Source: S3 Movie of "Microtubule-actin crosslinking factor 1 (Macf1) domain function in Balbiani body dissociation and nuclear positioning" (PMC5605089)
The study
The authors use mutants, genome editing and cytoskeletal drugs in zebrafish to ask how the giant cytoskeletal linker Macf1a and the cytoskeleton act in early (stage I) oocytes, on the Balbiani body (a large RNA-protein granule) and on the position of the nucleus.

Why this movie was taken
It belongs to the drug tests of microtubule function. Pieces of ovary from Tg(ef1a:dclk-GFP) fish, rich in stage I oocytes, were embedded in low-melt agarose and imaged live in 50 µM nocodazole, a drug that acts on microtubules (label "Noc"). Green is Dclk-GFP, which decorates microtubules. Single panel showing one oocyte. A companion movie shows the DMSO control; other movies show mitochondria. Tissue had been in the drug for no more than 15-20 min when imaging began. The printed clock runs from 0 to 135 min over 10 frames, so about 15 min apart if evenly spaced; the caption gives 140 min of treatment. No scale bar is visible in the frames supplied.

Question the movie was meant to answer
Does the microtubule signal in the oocyte change during nocodazole treatment, and if so how, where and when?

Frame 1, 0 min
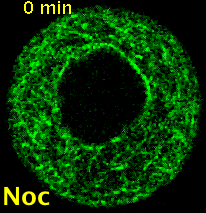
This is a stage I zebrafish oocyte, arrested in meiotic prophase, with a large nucleus (the germinal vesicle) surrounded by cytoplasm. At this stage the Balbiani body gathers RNAs, proteins and mitochondria on the future vegetal side of the nucleus. It later docks at the cortex and disperses, setting the animal-vegetal axis. Macf1a, which can bind both actin and microtubules, is needed for that dispersal and for keeping the nucleus central. Nocodazole binds tubulin and blocks its assembly, so dynamic microtubules should shrink first while stabilised ones last longer. The experiment therefore asks how much of the oocyte's array depends on continued tubulin turnover.

The oocyte still has an extensive array, although it has already had up to 15-20 min in drug, so this is not a true untreated baseline. Dclk-GFP marks a dense mesh of short filaments and clumps from nucleus to cortex. It also lines much of the nuclear envelope, as a nearly continuous band on one side and in patches on the other. The nucleus excludes the reporter and sits slightly off centre in this optical section. The Balbiani body is unlabelled, so I can't place it confidently. Dclk itself can stabilise microtubules, so the decorated polymer may be somewhat drug-resistant.

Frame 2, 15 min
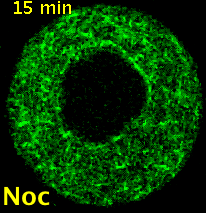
The oocyte keeps most of its microtubule array after roughly 30-35 min in drug, though the strands have begun to stand out less. Much of the coarse Dclk-GFP pattern at 0 min can still be matched here, about as well as between successive frames of the DMSO companion movie, so many of these microtubules or bundles have lasted 15 min in place. Signal in the cytoplasm is not lower, but the darkest gaps between strands have started to fill. Early loss of some polymer, with the reporter staying in the cytoplasm as haze, would do this.

The clearest difference is at the nuclear envelope, where the nearly continuous band is thinner and more broken, though a stretch persists. Perinuclear microtubules are probably starting to shorten or detach. The nucleus keeps its size and the surrounding strands still match, so a large focal shift is unlikely, although a small one could thin the line. Because released Dclk-GFP should stay in the cell, loss of filament texture is a better readout than total brightness. The nucleus holds its position.

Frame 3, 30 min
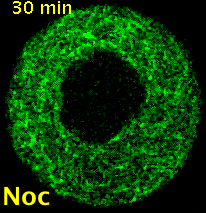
The oocyte is losing the ordered microtubule layer on its nuclear envelope while keeping most of its cytoplasmic array, now about 45-50 min into drug. The long Dclk-GFP band that still lined one side of the nucleus at 15 min is reduced to short patches, although a bright stretch remains elsewhere on the envelope. Two successive losses at this site make real disassembly or detachment more likely than before. Perinuclear microtubules may turn over faster, or lose their anchorage as they shorten. The nucleus has the same size in section as at 15 min, so a large change of optical plane is an unlikely cause, though a slight tilt is possible.

Between nucleus and cortex the mesh is still dense and textured, and a good part of its pattern can be matched to 15 min. The strands stand out slightly less again, with no dimming. That argues against wholesale depolymerisation so far and fits slow loss from a partly drug-resistant population, perhaps helped by Dclk itself. The nucleus has not clearly moved, so this partial loss has not visibly affected its position.

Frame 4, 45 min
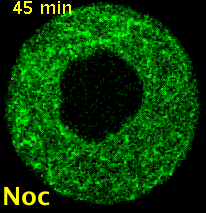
The oocyte's cytoplasmic array is now clearly breaking down, about 60-65 min into drug, as the softening seen since 0 min continues. In the sector where Dclk-GFP formed short streaks and small branched strands at 30 min, most are now specks and short fragments, and the dark gaps between them have partly filled with diffuse signal. Mean signal in the cytoplasm has not fallen and is about 6% higher. This is the pattern expected if microtubules shorten and release Dclk-GFP into the cytosol, with nocodazole-bound tubulin unable to replace lost polymer. Focus alone is a poor explanation for a decline that has gone the same way over three intervals, though it could add to it.

The bright stretch on the neighbouring nuclear envelope is gone too, leaving only scattered patches around the nucleus, which continues the perinuclear loss. On the opposite side the mesh stays brighter and coarser, so the array is probably not failing evenly. A short line of signal persists at the cortex, perhaps more stable polymer. The nucleus has not clearly moved.

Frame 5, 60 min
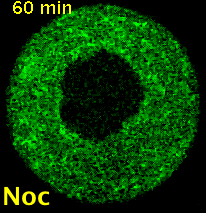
The oocyte keeps losing filament order over this interval, about 75-80 min into drug, without losing signal. Dclk-GFP strands stand out about a tenth less from their surroundings, and the pattern carries over less well from 45 min than over earlier intervals, although mean signal in the cytoplasm is unchanged. Polymer that shortens and hands its reporter to the cytosol would do this. In the sector between the nucleus and the cortex that broke down at 45 min, specks and a few short strands remain. The short cortical line is no longer visible; it may have disassembled or left the optical plane.

Two further changes fit a growing soluble or newly bound pool. Faint signal inside the nucleus rises from about 6% to 10% of the cytoplasmic level, spread across its width rather than only along its edge, so freed Dclk-GFP is probably entering it. A compact bright patch also becomes distinct near the cortex on the flank with the coarser mesh. It could be resistant polymer or a local body that binds reporter. Perinuclear signal stays patchy, with one cluster persisting. The nucleus has not clearly moved.

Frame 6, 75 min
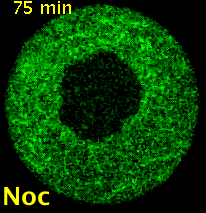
The oocyte's cytoplasm changes little in texture over this interval, about 90-95 min into drug, while more reporter appears in the nucleus. Dclk-GFP forms specks and short strands that stand out about as much as at 60 min, and there is no general dimming, so the rapid loss of filament order has slowed. The remaining pattern matches the previous frame only weakly, so this is not evidence of a large, stable array. Most of the long strands seen at the start are gone, and the persistent signal may be short polymer, freed reporter or both.

Signal inside the nucleus rises from about 10% to 16% of the cytoplasmic level. It is even from the centre outward, which fits Dclk-GFP released from microtubules slowly entering; out-of-focus cytoplasm should be strongest near the envelope, though it could contribute. The compact cluster at the nuclear envelope is dimmer and looser, so microtubules there may be shortening or unbundling, though strands moving through the plane could look the same. The bright flank patch remains near the cortex. The nucleus has not clearly moved.

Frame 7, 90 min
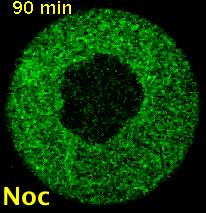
The oocyte's Dclk-GFP signal dims slightly over this interval, about 105-110 min into drug, without a further clear loss of texture. Mean signal in the cytoplasm falls by about 6% and many of the brightest strands and clumps fade, but the remaining specks stand out from their surroundings as much as at 75 min. Further net loss of polymer could contribute. Bleaching, or a small shift of plane, would fit as well, since the cell's section is about 2% smaller and the pattern matches the previous frame poorly.

The dimming is uneven: the flank with the bright cortical patch holds its brightness, while other sides fade. A faint streak now runs from near the nucleus toward the cortex, perhaps a surviving bundle that entered the plane. Signal inside the nucleus does not follow the dimming but edges up, from about 16% to 19% of the cytoplasmic level. An area at the nuclear edge stays darker than the rest, as a body that excludes reporter would, which supports slow entry of freed Dclk-GFP. The nucleus keeps its place relative to the cortex.

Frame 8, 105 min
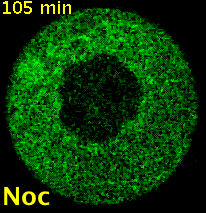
The oocyte shows little recognisable filament order about 120-125 min into drug, and the main local change is that its bright flank patch grows stronger. The patch, in the same place near the cortex since 60 min, is now broader and stands out more from the surrounding cytoplasm, with the small strands and loops seen there at 90 min less distinct. Soluble reporter should spread over 15 min, so a lasting patch suggests retained polymer or reporter bound to something immobile. A stressed Balbiani body could also contribute, since in damaged zebrafish oocytes this mitochondria-rich structure autofluoresces (PMC8607826).

Elsewhere the cytoplasm is fine-grained, with no further clear change in texture and slightly less signal, most obviously toward the cortex on the far side. Signal inside the nucleus rises again, to a little over a fifth of the cytoplasmic level, with the area at its edge still dark. This continues the pattern expected if freed Dclk-GFP is entering. The faint radial streak is no longer distinct, so it gives no evidence of a durable bundle. The nucleus has not clearly moved.

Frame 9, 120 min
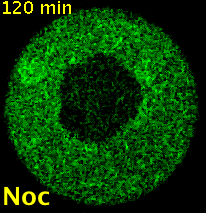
The oocyte's cytoplasm looks much as before, fine-grained and with little recognisable filament order, after about 135-140 min in drug. Total signal has barely changed, but that need not mean surviving microtubules, because Dclk-GFP released from polymer stays in the cell. One local change is on the side of the nucleus away from the bright flank, where Dclk-GFP is stronger in a patch against the envelope. Regrowth is unlikely in 50 µM nocodazole, so remaining polymer may have gathered there or entered the plane.

The bright flank patch persists near the cortex at about the same size and strength. Freely diffusing reporter would have spread by now, so this favours retained polymer or a local structure that binds reporter or fluoresces itself. The Balbiani body is one possibility, but without a marker that is a guess. Inside the nucleus the signal rises again, to about a quarter of the cytoplasmic level, and a patch at the edge stays dark. The small branched streak there is too close to noise to interpret, but the general rise supports reporter entry. The nucleus has not clearly moved.

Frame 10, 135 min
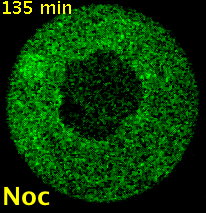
The oocyte ends the movie with Dclk-GFP signal but little recognisable filament order, up to about 150-155 min into drug. The cytoplasm is fine-grained, as expected if most long microtubules have been lost and their reporter is soluble or on short remnants. The bright flank patch has not dispersed: it keeps its place near the cortex and its size, with softer signal between it and the nucleus. The patch against the opposite envelope has weakened again, so that gathering was not lasting. A short, thin line still follows the envelope on the flank side, perhaps a stable remnant.

Signal inside the nucleus reaches about 30% of the cytoplasmic level and is even from centre to edge, except for one sharply dark area beside the envelope. A nuclear body that excludes reporter, possibly a nucleolus, would leave such a gap if freed Dclk-GFP has entered. Out-of-focus cytoplasm should be strongest near the edge, so it is the weaker explanation. The nuclear edge is slightly blurred beside the flank patch. The nucleus keeps its place relative to the cortex, so its position has not visibly depended on the lost filaments over this time.

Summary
A stage I zebrafish oocyte surrounds its large nucleus with microtubules that run through the cytoplasm to the cortex and line the nuclear envelope. Nocodazole blocks tubulin assembly, so polymer that turns over should shrink without replacement. At 0 min, already up to 20 min into drug, Dclk-GFP still marked strands throughout the cytoplasm and a long line on the envelope. That line thinned at 15 min and was reduced to patches by 30-45 min. Cytoplasmic strands lost contrast over the same hour: their structured contrast fell by nearly 40% from 0 to 60 min, then stayed roughly level to 135 min. Mean signal did not fall with it, rising by about a fifth to 75 min and then slipping by about a tenth. From 60 min a bright patch stood near the cortex on one flank.

The remaining signal may largely be freed reporter, so it is weak evidence for a large surviving polymer pool. The nucleus kept its place.

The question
Yes, the microtubule signal changes, in organisation rather than amount. The envelope line goes first (mostly 0 to 30 min), and cytoplasmic strands are lost steadily from 0 to 60 min, leaving fine-grained signal and the flank patch. The pattern also carries over less and less between frames, from a correlation of about 0.5 at the start to below 0.2 at the end. In the DMSO companion movie it stays near 0.5 over 140 min, strand contrast barely changes and a thick perinuclear band persists, so ordinary rearrangement or imaging is unlikely to explain the loss. This fits slow depolymerisation that releases Dclk-GFP. In other work, 80 min of nocodazole depolymerised microtubules in zebrafish oocytes of all stages (PMC4704784), whereas some microtubule asters in dclk2-GFP zebrafish yolk resist the drug (PMC8904445).

The movie answers the question well for one cell. It is still one oocyte in one plane per condition, without a pre-drug frame, and a small focus change or bleaching may contribute after 75 min.

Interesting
1. Signal inside the nucleus rises at every step, from about 3% of the cytoplasmic level at 0 min to 10% at 60 min and 30% at 135 min (displayed values, which clip the darkest pixels), while the space outside the cell and the DMSO nucleus stay dark. It is even from centre to edge, and a dark area recurs at one place near the envelope from about 45 min. Freed Dclk-GFP probably enters slowly, leaving out a nuclear body. Confidence is moderate. Z-stacks, a nuclear marker and photobleaching the nucleus would test it.

2. The flank patch becomes distinct at 60 min and strengthens to 135 min. It could be resistant polymer, reporter bound to the Balbiani body, or autofluorescence of a stressed Balbiani body (PMC8607826). It is roughly 15% of the cell's diameter and near the cortex, like the Mitotracker-labelled Balbiani body in the companion nocodazole movie, but its identity is a guess. Co-imaging mitochondria or Buc, staining acetylated tubulin, photobleaching and a non-transgenic oocyte would separate these.

3. The nucleus keeps its place, within about 2% of the cell's diameter, although filament order is largely lost. Its section shrinks by about 7%, but the DMSO nucleus shrinks at least as much, so that change is not evidence of a drug effect. What holds the nucleus could be actin or remaining short microtubules, which is a guess. Actin drugs, alone and with nocodazole, would test it.

